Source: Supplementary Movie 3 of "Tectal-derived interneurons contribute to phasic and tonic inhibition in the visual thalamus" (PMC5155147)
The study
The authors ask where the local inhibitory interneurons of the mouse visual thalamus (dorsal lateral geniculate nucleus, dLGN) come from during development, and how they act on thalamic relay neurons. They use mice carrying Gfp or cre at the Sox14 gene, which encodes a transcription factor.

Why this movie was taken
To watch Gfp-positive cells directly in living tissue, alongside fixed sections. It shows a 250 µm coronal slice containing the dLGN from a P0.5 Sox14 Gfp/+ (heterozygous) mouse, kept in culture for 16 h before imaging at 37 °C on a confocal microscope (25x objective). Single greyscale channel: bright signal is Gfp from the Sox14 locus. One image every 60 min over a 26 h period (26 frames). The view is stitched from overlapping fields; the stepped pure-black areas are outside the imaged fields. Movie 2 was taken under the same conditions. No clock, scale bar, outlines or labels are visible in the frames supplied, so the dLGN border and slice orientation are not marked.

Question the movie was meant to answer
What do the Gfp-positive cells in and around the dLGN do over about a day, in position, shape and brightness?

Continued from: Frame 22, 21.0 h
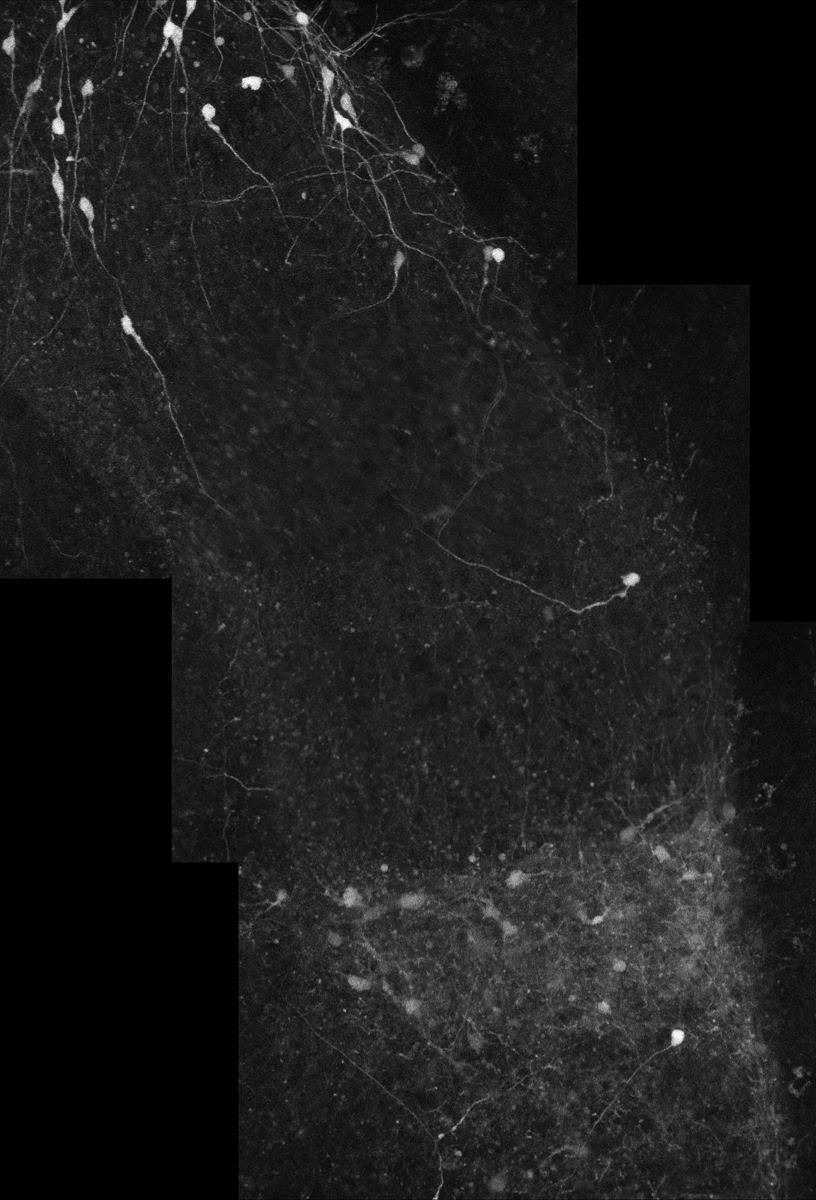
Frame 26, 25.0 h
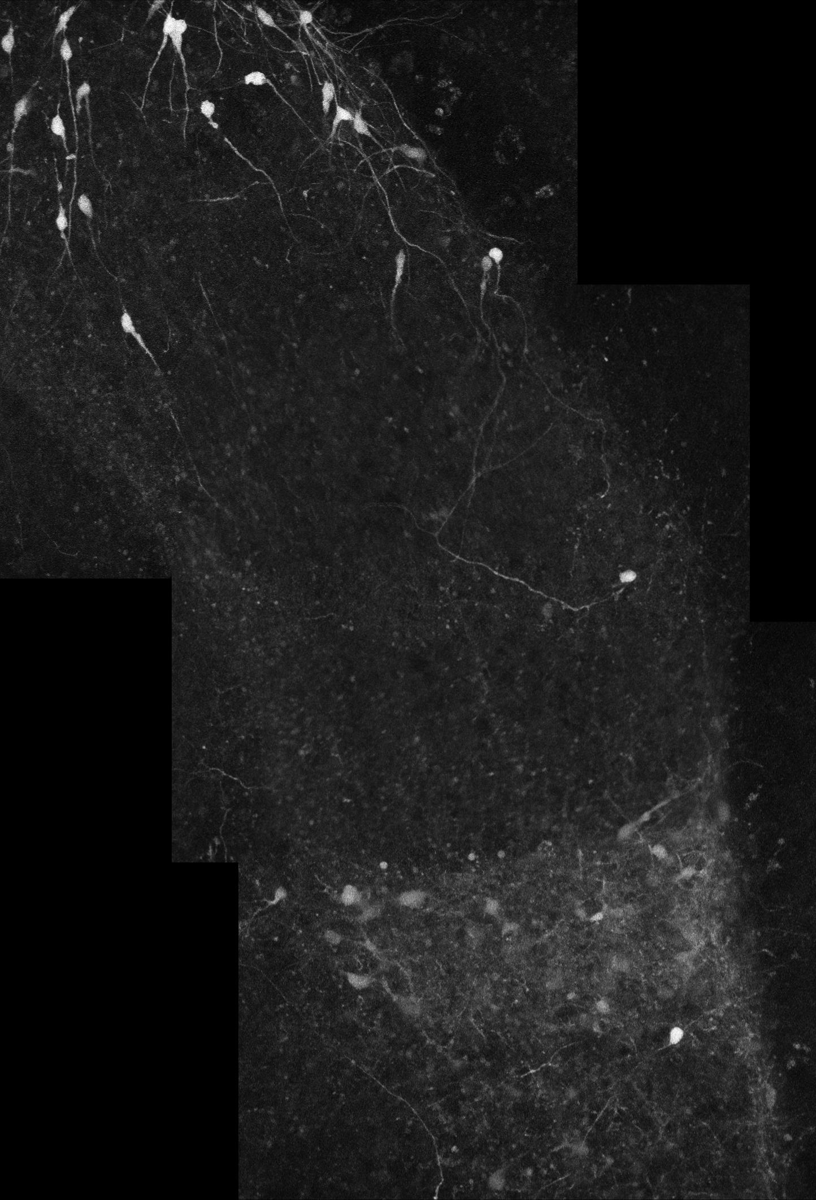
A Gfp-positive cell can replace the process it has been following, so a leading branch is not a final commitment. A dim cell inward of the marginal group, not the one that dropped its straight branch earlier, puts out a straighter branch by 22 h beside its long-held oblique process, carries both for about an hour, then loses the oblique one by 24 h. Its soma elongates but advances only slightly, so the process turns before the nucleus does.

Soma movement continues elsewhere. One inner-group cell advances about one to two soma lengths toward the presumed dLGN, mostly from 23 to 25 h, elongating and then rounding, which again fits a nuclear step. Behind it, another soma slips past a resident cell near the imaged edge between 23 and 25 h and starts along its own process. In the marginal group, a soma probably slips past its bright neighbour between 22 and 23 h. The deeper cell and the bright bulb far inside stay put. The neurite reaching the bulb's process persists, but that process thins beside the bulb, through focus or loss of its connection.

One soma at the probable IGL's dLGN-facing edge fades abruptly between 21 and 22 h, and another within the band dims by 24 h while a neighbour stays bright, perhaps through focus loss or degeneration. No displaced soma appears, so entry from this side remains unsupported.

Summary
Some Gfp-positive cells migrate toward the presumed dLGN as likely immature neurons, while most neurons of the probable IGL stay settled. Migrating cells extend processes first and move their somata later, in hourly-scale bursts separated by pauses and retreats. The deeper cell shows this best: its soma rounds and stalls at 6-7 h, then elongates and advances until 10 h while its tip barely moves, as expected if nuclear translocation follows tip growth. It gains little ground afterward. Inner-group cells advance at 5-9, 9-11, 15-16 and 23-25 h, while one backs up about three soma lengths between 6 and 12 h. A faint soma first seen at 9 h heads a curved process already inside the presumed dLGN and creeps about two soma lengths along it by 17 h; after 22 h it swaps that process for a straighter one. On the margin, one cell of the outer pair advances only in the first 3 h, and its partner retreats and then returns.

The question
Partly answered. Over a day, several Gfp-positive cells change position toward the presumed dLGN, from the end opposite the probable IGL (0-3, 4-5, 5-10, 15-16 and 23-25 h), becoming elongated during steps and rounder during pauses, with leading branches remodelled. This matches the companion Movie 2, whose legend puts most migrating cells dorsal to the dLGN and moving ventrally. Most remain near their starting end at 25 h, so broad colonisation is not shown. Most probable IGL somata hold position and none visibly enters the dLGN; the one that clearly moves, at the band's far edge from 5 to 12 h, goes away from it. The whole field is recorded about a third brighter from 5 h, and single cells later brighten or fade as depth could also explain, so changes in Sox14 expression cannot be inferred. With borders unmarked and the source outside the field, the movie supports directional entry but cannot establish midbrain origin or interneuron identity. Lineage work elsewhere shows midbrain-derived precursors entering the dLGN dorsoventrally around birth (PMC7906600).

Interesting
First, a cell far inside the presumed dLGN has several branches at 0 h but one dominant process by 5 h, which grows back toward the incoming cells until 9 h. It may be a migrating neuron becoming polarised or a neuron pruning its arbor. The simplification is fairly clear, its cause uncertain; three-dimensional imaging with axonal and dendritic markers would distinguish these.

Second, neurites from the entry side meet that cell's process twice: a fast bulb-tipped one nears its tip at 7 h, and one from the margin reaches it by 21 h and still meets it at 25 h. It could be guidance or early synaptic contact, or mere overlap in projection. Confidence is low; sparse two-marker labelling with super-resolution or electron microscopy, then ablating one partner, would test it.

Third, neighbouring inner cells move oppositely between 7 and 12 h, so a shared tissue cue probably does not set each step alone. The divergence is moderately secure. Imaging every few minutes with a nuclear or centrosome marker, with and without myosin II inhibition, would test whether nuclear steps are timed within each cell.

